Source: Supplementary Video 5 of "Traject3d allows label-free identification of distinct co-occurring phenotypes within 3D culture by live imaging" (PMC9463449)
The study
The authors grow human PC3 prostate cancer cells and PC3-derived lines as 3D spheroids from single cells on a thin layer of Matrigel, film them without labels by phase contrast (IncuCyte, 10x, one image per hour), and use software to sort spheroids by size, shape and movement into lettered states (A to P), then sort tracked spheroids into numbered trajectories by their sequence of states.

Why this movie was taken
One animation was made per trajectory; this is Trajectory 5. Panels, left to right: motif, where letter height is the proportion of spheroids in each state, in 12 h intervals; map of states (PCA of mean features, drawn as outlines), with grey lines for transitions and darker meaning a higher proportion; phase image of a computer-chosen representative spheroid, outline coloured by its current state (colours match the letters); plot of its Area (red), Displacement (green) and DistanceTraveled (grey-blue) against frame number. The clock runs from 1 to 96 hrs. No scale bar is visible; which PC3 line or treatment the spheroid came from is not stated.

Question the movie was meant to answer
Which states do spheroids in this group occupy over four days, how do they move between them, and do size and movement change?

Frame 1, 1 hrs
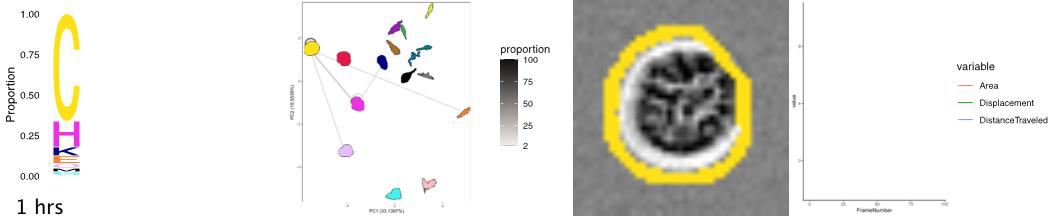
The system is a prostate cancer spheroid: PC3-lineage cells seeded singly on Matrigel, a laminin- and collagen IV-rich basement membrane gel. From other work, single PC3 cells in this kind of culture first grow as spherical aggregates and may then protrude and elongate into invasive chains (PMC7955138). Cortical actomyosin tension rounds a cell or group up, while integrin engagement with the matrix and Rac- or Rho-driven protrusion spread it. Cell-cell adhesion holds a group together but need not oppose invasion: PC3 cells lack alpha-catenin, and their N-cadherin junctions support collective migration (PMC3554680). Shape, area and movement therefore serve as label-free readouts of this balance. The experiment asks how spheroids sharing Trajectory 5 move between such states over four days.

At the start, the representative is compact and non-invasive: its edge is nearly circular, with no protrusions, and a bright phase halo shows a thick, rounded body rather than a flattened one. In this group's related protocols filming starts about four hours after plating (PMC9997661), so it is probably still one cell or very few; the mottled interior cannot be read as separate cells or a lumen.

Its outline marks it as state C, which holds roughly two-thirds of the group in this first interval; H is next and a few other states are minor. Faint transition lines link C to H and other states, including an elongated one, so roundness is common but not universal. Area and movement have no plotted history yet.

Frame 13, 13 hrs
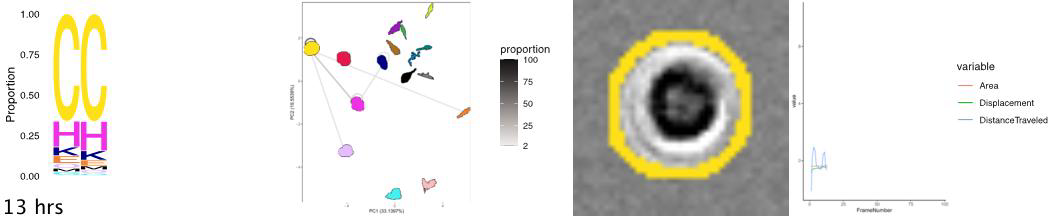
The spheroid holds its rounded, cohesive form through the first half day while its contents keep rearranging. It stays in state C with no lasting protrusion, so cortical tension probably still outweighs spreading on the matrix. The outline dents briefly where the dark body reaches it, at 3 and 7 to 8 hrs, and recovers. The body widens and narrows from hour to hour and ends at 13 hrs as a small, smooth core inside a broad halo, about half its apparent area at 1 hr. The outlined area falls by only about 7%, so this could be rounding, perhaps around a division, but a focus shift would look similar and I would not call it loss of cell mass.

DistanceTraveled shows two brief peaks, near 3 and 10 to 11 hrs, while Displacement stays low. The animations for Trajectories 1, 4 and 6 show peaks at the same hours, so they probably reflect a shift common to the plates or stage rather than this spheroid jostling. The curves are probably group averages.

Across the group, C remains about two-thirds and H second, so most spheroids have not begun to spread or elongate.

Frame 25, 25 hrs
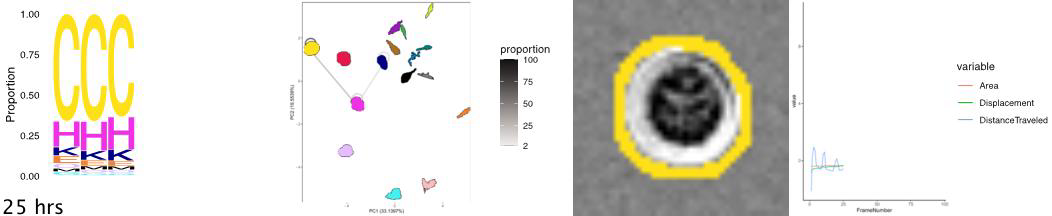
The spheroid stays cohesive and non-invasive through its first day, but its apparent breadth swings faster than growth could explain. The body is lopsided at 14 to 15 hrs, small and round at 16 hrs, nearly twice that area at 17 to 18 hrs with a dented edge and thin halo, and small again by 19 hrs. The outlined area changes little. Brief flattening onto the matrix followed by contractile rounding could do this, but so could a focus change, so active restoration is only a guess. Internal bands at 25 hrs could be cell borders, but they do not establish a division.

The spheroid leaves state C once: at 20 hrs it is classed as E, the elongated state, and by 21 hrs it is C again. Its body is still rounded at 20 hrs, and only the outline is pinched where the halo breaks, so this is probably a classification flicker rather than elongation.

DistanceTraveled gains a third, lower peak near 20 hrs, again at the same time as in other trajectories, while Area and Displacement stay nearly flat. It gives no evidence for movement of this spheroid.

Across the group, C slips slightly and H gains. The displayed transitions narrow to C–H and H–K, and the link from C to the elongated state disappears, so most exchange now runs through H.

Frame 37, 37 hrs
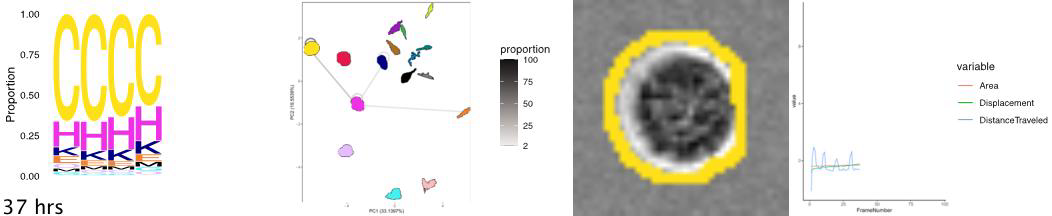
The spheroid keeps returning to a compact, round form between short spells of broadening. At 26 hrs its body widens by about half, with a dented edge, and is back to size at 27 hrs; it is smallest at 28 hrs. It bulges to one side at 30 hrs, is slightly oval at 33 hrs and small and round at 34 hrs. By 36 to 37 hrs it is broad and mottled, with a thin halo on one flank. Partial relaxation of cortical tension and flattening onto the matrix is possible, much as around 17 to 18 hrs. The outline hardly grows with these spells and the interior loses contrast in the broadest frames, so a focus shift is at least as likely, and growth cannot be read from them. It remains in state C, with no invasive protrusion.

DistanceTraveled peaks a fourth time near 30 to 31 hrs while Displacement stays low. Trajectories 1, 4 and 6 show this peak too, so it is probably an imaging or plate-wide shift rather than repositioning.

Across the group, C falls to just over half as H and K rise, and E, earlier linked to C, is now linked to H. A minority is therefore leaving the compact form, with H as the hub.

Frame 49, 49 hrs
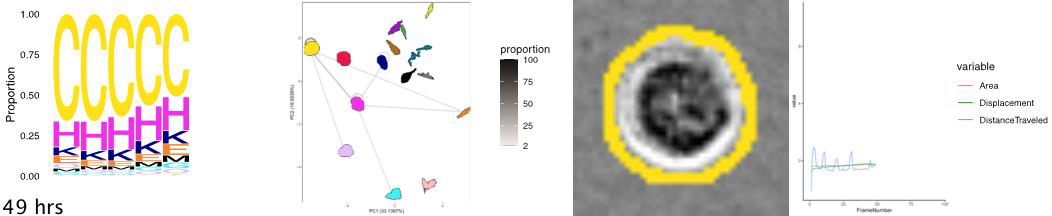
The spheroid reverses its 37 hrs broadening within one hour and then begins a small but lasting enlargement. From 38 to 41 hrs its body is small and dark inside a thick halo, so that broadening was a reversible shape or focus change. At 42 hrs the body looks almost twice as large, pale and sharp-rimmed, and by 43 hrs most of that is gone, too fast for growth. From 44 to 49 hrs the mottled body stays about 30% larger in area than at 38 to 41 hrs, and the outline is about 8% larger. Because both rise and hold, early growth is plausible, though partial flattening would also fit and no division can be identified. The edge is haloed and slightly irregular, without invasive protrusions, and the pale central patch at 49 hrs is not evidence of a lumen.

The spheroid remains in state C. Specks beside it keep almost the same distance from 46 to 49 hrs, which suggests it is staying put. The group's DistanceTraveled curve shows only a small peak near 44 hrs and then settles slightly higher than before.

Across the group, C falls to about half as K and the elongated state gain. Transitions now include a direct link from C to the elongated state and faint links to other states, which weakens my view of H as the sole hub.

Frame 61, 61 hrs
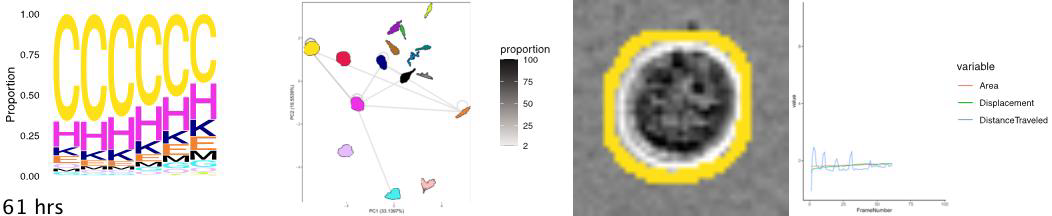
The spheroid tightens once more, then fills out and stays broad, without invading. Its dark body is smallest at 53 hrs inside a thick halo, widens from 55 to 58 hrs, becomes slightly oval at 59 hrs and is round with a thin halo at 61 hrs, about half as large again in area as at 53 hrs. The outline hardly enlarges, so the body mainly expands into space the halo had occupied. It has probably relaxed or settled onto the matrix, perhaps with added cell mass, though a focus change could contribute. The pale patches keep shifting, so they show neither a stable lumen nor countable cells.

It remains in state C, and a speck beside it stays at nearly the same distance until about 59 hrs, so it probably moves little. The group's DistanceTraveled curve has no sharp peak, but it runs slightly above its level before 44 hrs, and Area and Displacement rise gently.

The group diverges further from this representative: C drops to just over 0.4, while H, K, E (the elongated state) and M, whose map outline is tapered, gain. New links involving M suggest that some spheroids are losing roundness by more than one route, perhaps as protrusion overcomes cortical tension.

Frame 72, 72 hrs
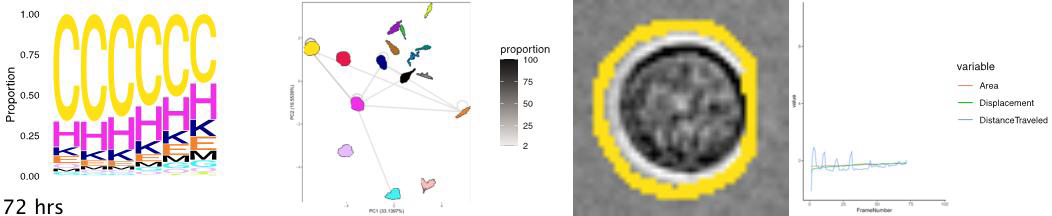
The spheroid is now clearly enlarging while it stays cohesive. From 61 to 71 hrs its dark body gains about 30% in area and the outline about 7%. The halo narrows, and at 72 hrs the body is wider still, with a crisp dark rim. Because outline and body rise together over several hours, cell growth is the likeliest reason, with some flattening possible. The last step adds about 16% to the outline in one hour, too fast for growth alone, so focus or spreading must contribute. No division can be identified.

The edge is disturbed briefly on the way. By 63 hrs the spheroid is oval and notched on one flank, and at 64 to 65 hrs the outline carries a blunt lobe, with weak halo at 65 hrs. A short-lived bulge or cell rearrangement could produce this, but segmentation following the broken halo could too. The lobe is gone by 66 hrs, so it is not sustained invasion. It remains in state C.

The group's DistanceTraveled curve climbs slowly with small ripples, and its Area curve continues its slight rise.

The group proportions and links are unchanged because both frames display the same 61 to 72 hrs interval, so this gives no independent evidence that divergence has paused.

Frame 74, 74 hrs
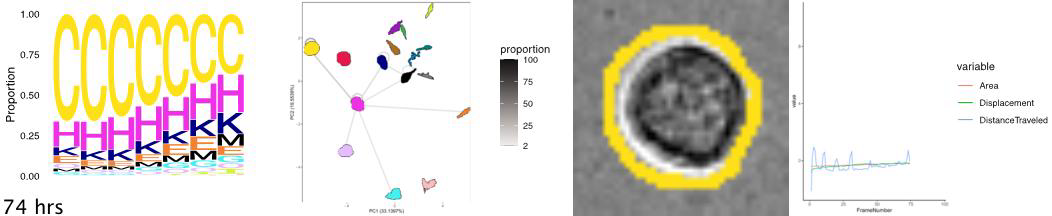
The spheroid gives back the sudden widening seen at 72 hrs while keeping its rounded form. Its outlined area falls by about 9% at 73 hrs and 5% more at 74 hrs, returning close to its 71 hrs size, so that last step was a passing change of shape or focus rather than added mass. At 73 hrs one flank is flattened and the outline indents there. By 74 hrs that flank has filled out, and a blunt corner appears farther round the edge. Cells pushing or rearranging beneath a tense cortex could move the irregularity in this way, though two hourly frames cannot separate that from rotation or a focus change. No protrusion extends, and it remains in state C.

DistanceTraveled peaks sharply at 73 hrs, about as high as the early peaks, then falls as Displacement and Area stay nearly flat. Trajectories 1, 4 and 6 also peak at this hour, so a plate-wide or imaging shift is the better explanation than renewed movement of this spheroid.

Across the group, C falls to just under 0.4 while H and K hold or gain, and M overtakes E. The direct C–E link disappears and H gains a link to another state, so for this interval H again looks like the main hub, partly reversing my doubt at 49 hrs.

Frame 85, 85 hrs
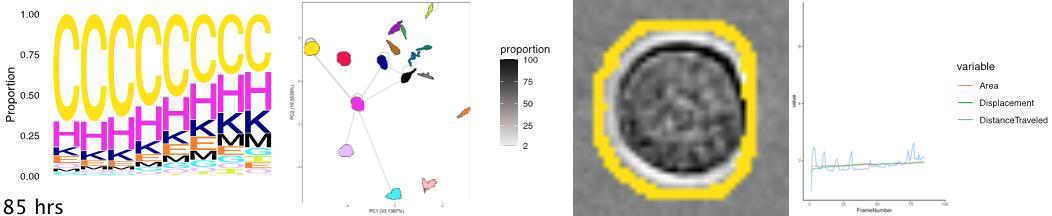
The spheroid enlarges steadily while its edge is more restless than at any time since the first day, and it stays whole. From 75 to 85 hrs its outlined area rises by about a fifth and its dark body by nearly a third. Because the rise continues over many frames, growth is the likeliest cause, though flattening could add to it and no division is identifiable.

A small bump stands out on one flank at 76 hrs, and notches appear at changing places from 79 hrs. At 82 hrs the body is drawn out to a blunt point on one side, with a bright spot at its base; the point is shorter at 83 hrs and gone by 84 to 85 hrs, when the edge is rounded again. A cell pushing out or rearranging within a tense group could do this before cohesion restores the form. It is not sustained invasion, and focus or segmentation of a broken halo could exaggerate it.

DistanceTraveled reaches its highest peak near 77 hrs, but other trajectories peak then too, so that burst is probably an imaging or plate-wide shift. After it the curve settles above its earlier baseline, which suggests that spheroids in this group move more each hour, still with little net displacement.

The representative remains in state C. Across the group, C slips only slightly as the final interval begins; E shrinks and its link with H disappears, while H–M persists. Divergence therefore seems to be slowing, with H still the hub.

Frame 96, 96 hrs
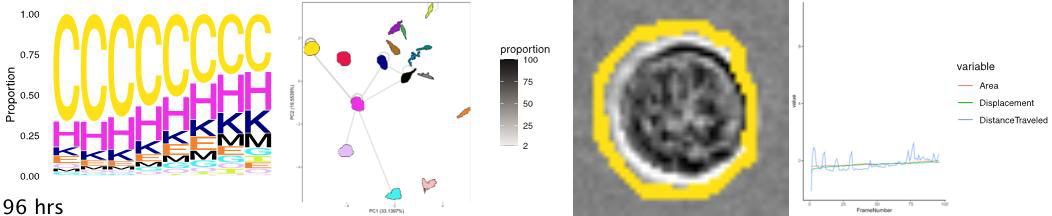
The spheroid finishes four days round, cohesive and in state C, as it began, but larger. Its outlined area averages about 40% more over these last hours than in the first half day, and the dark body more than twice as much, so growth has probably occurred without loss of roundness. It is largest at 92 to 93 hrs, when the body is taller, then its outline falls by about 11% within an hour as one flank flattens at 94 hrs. By 96 hrs it is round again and about the size it was at 84 hrs. Contraction, rotation, loss of a cell or a focus change could each explain so fast a drop. No invasive protrusion forms.

The interior mottling coarsens from about 91 hrs, with bright spots at 94 hrs that fade by 95 hrs. Rearranging or dying cells could cause this, as could focus, so it shows neither division nor a lumen.

DistanceTraveled makes only ripples, below its 77 hrs peak, but they ride on a higher baseline than in the first three days. The group's Area and Displacement curves rise gently together, so movement per hour has increased more clearly than net drift.

The group panels are unchanged within this final interval. Over four days C falls from about two-thirds to just over a third while H, K and M gain, so this representative captures the persistently round members but not the group's diversification.

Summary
The system is a group of PC3-lineage spheroids grown from single cells on Matrigel. From other work, such cells first form spherical aggregates, some of which then protrude and elongate (PMC7955138). The representative stays whole and rounded throughout and is in state C in every frame but one, a one-hour flicker to E at 20 hrs while its body is still round. Through the first 42 hrs its body broadens for an hour or two and shrinks back, near 17 to 18, 26, 36 to 37 and 42 hrs. It then enlarges: slightly from about 44 hrs and clearly after 60 hrs. Its outlined area averages about 40% more in the last 12 hrs than in the first, and its dark body more than twice as much. Its edge becomes irregular at 63 to 65 and 73 to 83 hrs, with a blunt point at 82 hrs, then recovers; no invasive protrusion persists.

The group diversifies around it. C falls from about two-thirds to just over a third, mostly after 37 hrs, as H, K and M gain and E rises and then shrinks. Phase contrast establishes no division, lumen or molecular cause.

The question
The movie answers this partly. Occupancy is clear: C dominates at 1 and 25 hrs, diversity is greater by 61 hrs, and at 96 hrs C and H lead, followed by K and M. Transitions are fairly clear. C–H and H–K are the displayed links at 25 hrs; links involving E and M appear by 61 hrs; at 74 and 96 hrs H is the hub. The lines are faint and undirected, so they do not show who moved which way. The plotted curves are smoother than the drawn spheroid's own area and are probably group averages. Area and Displacement rise gently. DistanceTraveled also changes: apart from its sharp peaks, its baseline climbs after about 44 hrs and is highest after 77 hrs, while it stays flat in Trajectory 4. Size and movement therefore both increase in the group, but the curves cannot show whether they change when a spheroid switches state.

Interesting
First, the representative grows without losing its shape. If its dark body were a sphere, its volume would rise nearly fourfold, about what two rounds of division would give, but flattening and a narrowing halo also enlarge the body. I am confident that it enlarges and moderately sure that growth contributes. Nuclear and death reporters with confocal volumes would test it.

Second, the body's early broadening reverses within an hour or two, too fast for growth. Flattening and contractile rounding could do this, but so could focus, and I am unsure which. Filming z-stacks with a myosin reporter, with and without blebbistatin, would help.

Third, the sharp DistanceTraveled peaks near 3, 10 to 11, 20, 30 to 31, 73 and 77 hrs also appear in the animations for Trajectories 1, 4 and 6, so I am fairly confident that they are stage, plate or handling shifts rather than bursts of cell movement. The rising baseline is more interesting, because it differs between trajectories. Registering each frame on fixed beads would remove the peaks and show whether the baseline rise is real motility or shape change moving the centroid.

